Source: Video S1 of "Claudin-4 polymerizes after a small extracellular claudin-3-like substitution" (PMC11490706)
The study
Claudins are the transmembrane proteins that form the backbone of tight junctions, the seals between epithelial cells. The authors compare two close relatives, claudin-3 and claudin-4, to find which parts of the protein affect how claudins assemble at cell-cell contacts. They use modelling, imaging in non-epithelial cells and barrier tests in epithelial cells.

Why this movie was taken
It belongs to the live-cell imaging part, done without fixation to avoid fixation artifacts. It shows a region between two living COS-7 cells (monkey kidney line, non-epithelial) transiently expressing human, unmutated claudin-4 with a SNAP-tag, labelled with the far-red dye BG-JF646. Single panel, greyscale; brightness reports SNAP-claudin-4. Live STED super-resolution at 37 °C, 20 nm pixels, 1.96 s per frame; the printed clock runs from 0.00 to 5.88 s, so about four distinct images, each repeated many times in the file. Scale bar 1 µm. The very bright object near the centre is not identified by the paper.

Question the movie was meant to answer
How is claudin-4 arranged where two living cells meet, and does that arrangement change over a few seconds?

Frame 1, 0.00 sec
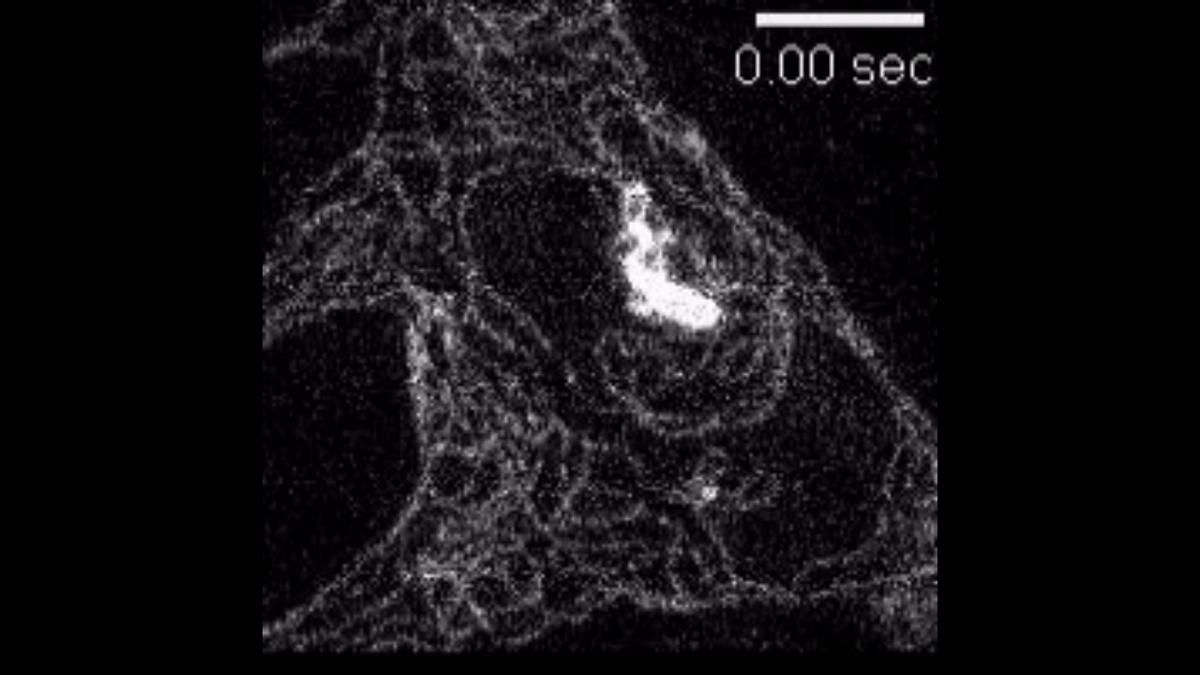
Claudin-4 is a four-pass membrane protein whose two extracellular loops can contact claudins in the facing cell, while side-by-side contacts within one membrane can polymerise claudins into strands. In epithelia, such strands form the tight-junction seal. COS-7 cells lack claudins of their own, although they do have the scaffold protein ZO-1 (PMC9411157), so SNAP-claudin-4 must organise largely through its own interactions. Earlier work found no strands of claudin-4 alone in non-epithelial cells (PMC9246906) and a mostly uniform distribution in fixed and living COS-7 cells (PMC9411157). The experiment asks what claudin-4 builds where two living cells meet, and whether it rearranges within seconds.

At the start, claudin-4 is far from uniform. Fine lines, roughly 60 nm wide, curve, branch and join into an irregular mesh-like pattern whose openings range from a few hundred nanometres to about a micrometre, with diffuse signal between some lines. That width is close to the 69 ± 14 nm reported for live SNAP-claudin-3 strands (PMC9411157), but membrane folds, overlapping cell edges, vesicle outlines or endoplasmic reticulum carrying newly made claudin-4 could also look like this. The long lines bordering empty space are probably plasma-membrane edges. Claudin-4 is densest in a bent body about 1 µm from end to end, perhaps an aggregate, internalised membrane or a stacked fold. A single image cannot show which of these structures are stable.

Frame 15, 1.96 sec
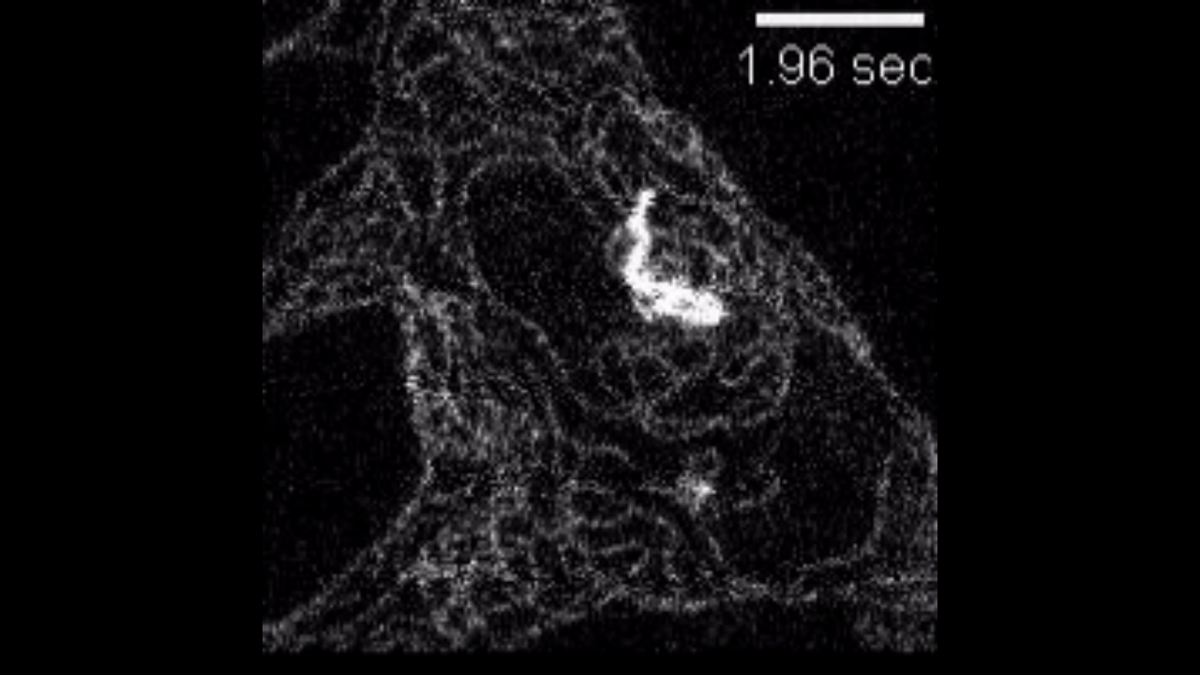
Within two seconds, the claudin-4 mesh flexes but keeps most of its pattern, so the fine lines outlast the interval. Below the dense body, the faint arcs seen at the start have become clearer small loops about 0.2–0.3 µm across, lying within about 50 nm of the earlier arcs. The ring-like outlines in the crowded corner of the contact farthest from the dense body stay in place. Real change is local: claudin-4 lines beside the dense body, on the side facing the outer cell edge, no longer match. The border of the large signal-poor area next to the body's tip moves inward by about 0.1 µm.

Freely diffusing claudin-4 alone would not keep such outlines for two seconds, so something holds the pattern: claudin contacts, the shape of the membrane, or both. Shifts of tens of nanometres fit flexible lines on soft membrane. In other live COS-7 cells, claudin-3 strands also move, break and let meshes fuse (PMC9411157). Total signal falls by about 15%, probably from dye bleaching, and sparse signal makes the faintest lines look less stable than they are.

The dense body keeps its bend and lower arm, but its upper arm narrows from about 220 to 120 nm and loses a side projection, making a wholly rigid aggregate less likely.

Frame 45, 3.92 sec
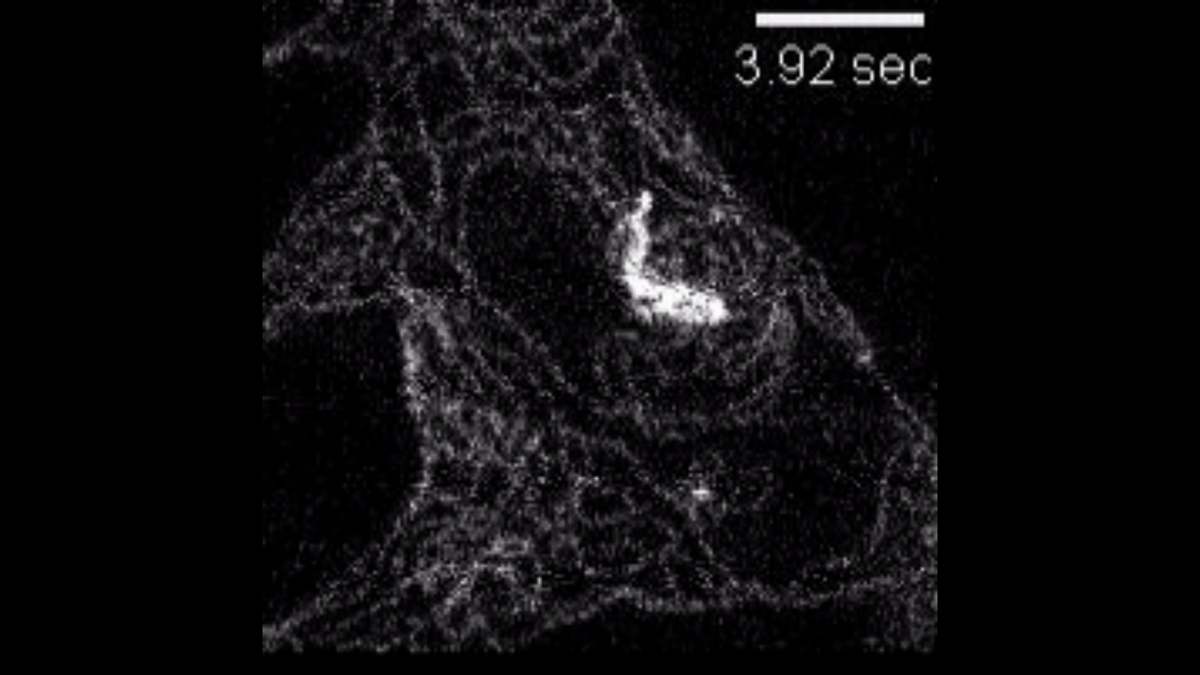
Claudin-4 again keeps most of its pattern while individual lines shift and fade. Below the dense body, the small loops become faint and grainy, yet their outlines can still be matched to the previous image with displacements of about 30–60 nm, so they weaken and shift rather than vanish. A curved band strengthens there on the side nearest the outer cell edge. In the crowded corner farthest from the dense body, bright short streaks stand out on the same framework of lines. Beyond the large signal-poor area, away from the dense body, a broad U-shaped line becomes distinct, following outlines that were already there more faintly. The cell edges stay close to where they were.

Unpolymerised membrane proteins can typically diffuse several hundred nanometres in two seconds, so persistence of 0.3 µm loops means that claudin-4 is held in lines or that the membrane beneath keeps its shape. Rippling of that membrane, or flexing of claudin assemblies, would explain the displacements. Dye bleaching removes about another 15% of the signal and probably causes much of the fading.

The dense body holds its position and bend. Its upper arm stays about as narrow as two seconds earlier, so the narrowing was not a passing fluctuation.

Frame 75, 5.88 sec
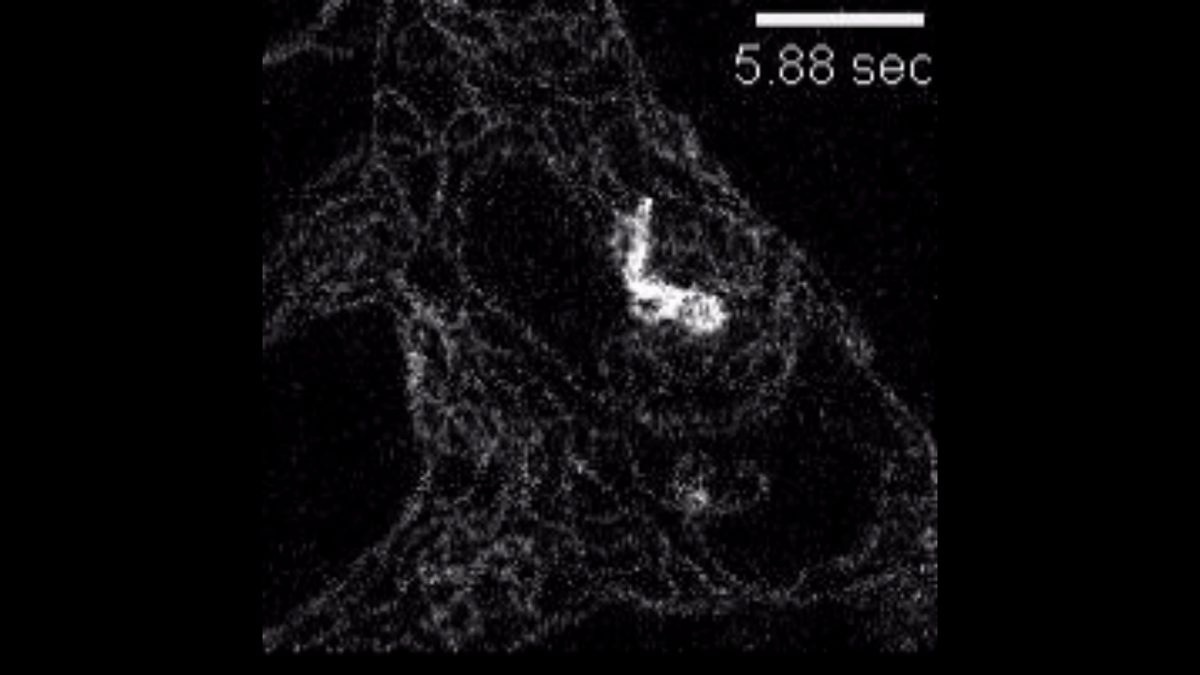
Claudin-4 still traces much of the same mesh after nearly six seconds, with replacement confined to parts of it. In the crowded corner farthest from the dense body, the rings and streaks lie almost exactly where they were. A closed outline about 0.35 µm across beside the large signal-poor area completes an arch already present two seconds earlier. A separate arch nearby, against the cell edge, has no clear earlier counterpart. Some fine lines between the small bright spot and the cell edge no longer match, and a curved outline beside the spot becomes clearer. The outer edges hold, with slight bends.

Across all three intervals, most claudin-4 outlines of 0.2–0.4 µm can be followed from one image to the next, moving by tens of nanometres. The contact therefore holds an irregular pattern that flexes and remodels locally. Claudin contacts or stable membrane folds could both maintain it. Overall signal has dropped by about 40% since the start, so some apparent losses may be lines that became too faint to see.

The dense body keeps its bend, while its upper tip has drawn back by roughly 80 nm since the start and the end of its lower arm is rounder, with a patchy, slightly dimmer interior. Folded membrane or clustered vesicles would fit, but one image cannot settle it.

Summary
Claudin-4 can bind claudins in the facing cell and alongside it in the same membrane, and strand formation requires these contacts to hold together. In COS-7 cells, which lack claudins of their own, SNAP-claudin-4 lies along fine lines about 60 nm wide that join into an irregular mesh-like pattern. From 0.00 to 5.88 s, the outer edges and most outlines 0.2–0.4 µm across persist, shifting by about 10–60 nm between images. Below the dense body, arcs sharpen into small loops at 1.96 s, then fade and shift at 3.92 s without fully disappearing. Replacement is local: beside the dense body in the first interval, and near the cell edge and the small bright spot in the last. Claudin-4 is therefore held in place, by its own contacts or by membrane shape, on a flexible framework. Signal falls by about 40%, probably through dye bleaching, which makes turnover look greater. The dense body stays bent, but its upper arm narrows by 1.96 s and stays narrow.

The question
Partly answered. Claudin-4 is arranged in an irregular meshwork of lines, with diffuse signal, long borders and one dense body. The arrangement changes within seconds, mainly by bending and small displacement, with loss or gain of lines in a few places. All four images show this best in the crowded corner farthest from the dense body, which stays nearly fixed, and below the dense body, where loops shift and fade. What the lines are remains unclear. The video's caption calls this a SNAP-claudin-4 meshwork, but strands, membrane edges, folds, vesicles and endoplasmic reticulum could all give such outlines, and there is no membrane marker, second label or depth information. Four noisy images cannot separate strand remodelling from membrane movement.

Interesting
First, the pattern lasts longer than expected for free claudin-4. Earlier work found claudin-4 mostly uniform in living COS-7 cells (PMC9411157) and found no strands of it in non-epithelial cells (PMC9246906), yet here lines persist for seconds, with a width close to the 69 ± 14 nm of live claudin-3 strands (PMC9411157). Claudin-4 may assemble loosely in living contacts, or it may outline folded membrane. Low to moderate confidence; faster imaging with a membrane dye and an endoplasmic-reticulum marker, and a polymerisation-deficient mutant, would test this.

Second, the dense body's lower arm looks solid at 0.00 s and has a rounded end with a patchy, slightly dimmer interior at 5.88 s. It could be clustered vesicles or folded membrane. Low confidence, because saturation at the start may hide structure; endosome and lysosome markers, or correlative electron microscopy, could identify it.

Third, the large signal-poor areas are not empty: their signal is about three to five times that of the cell-free background in the upper right at every time point. They probably hold sparse, diffuse claudin-4 or membrane out of focus, and open gaps between cells are less likely. Moderate confidence that they differ from cell-free space; labelling each cell's membrane separately, with three-dimensional STED, would distinguish the causes.

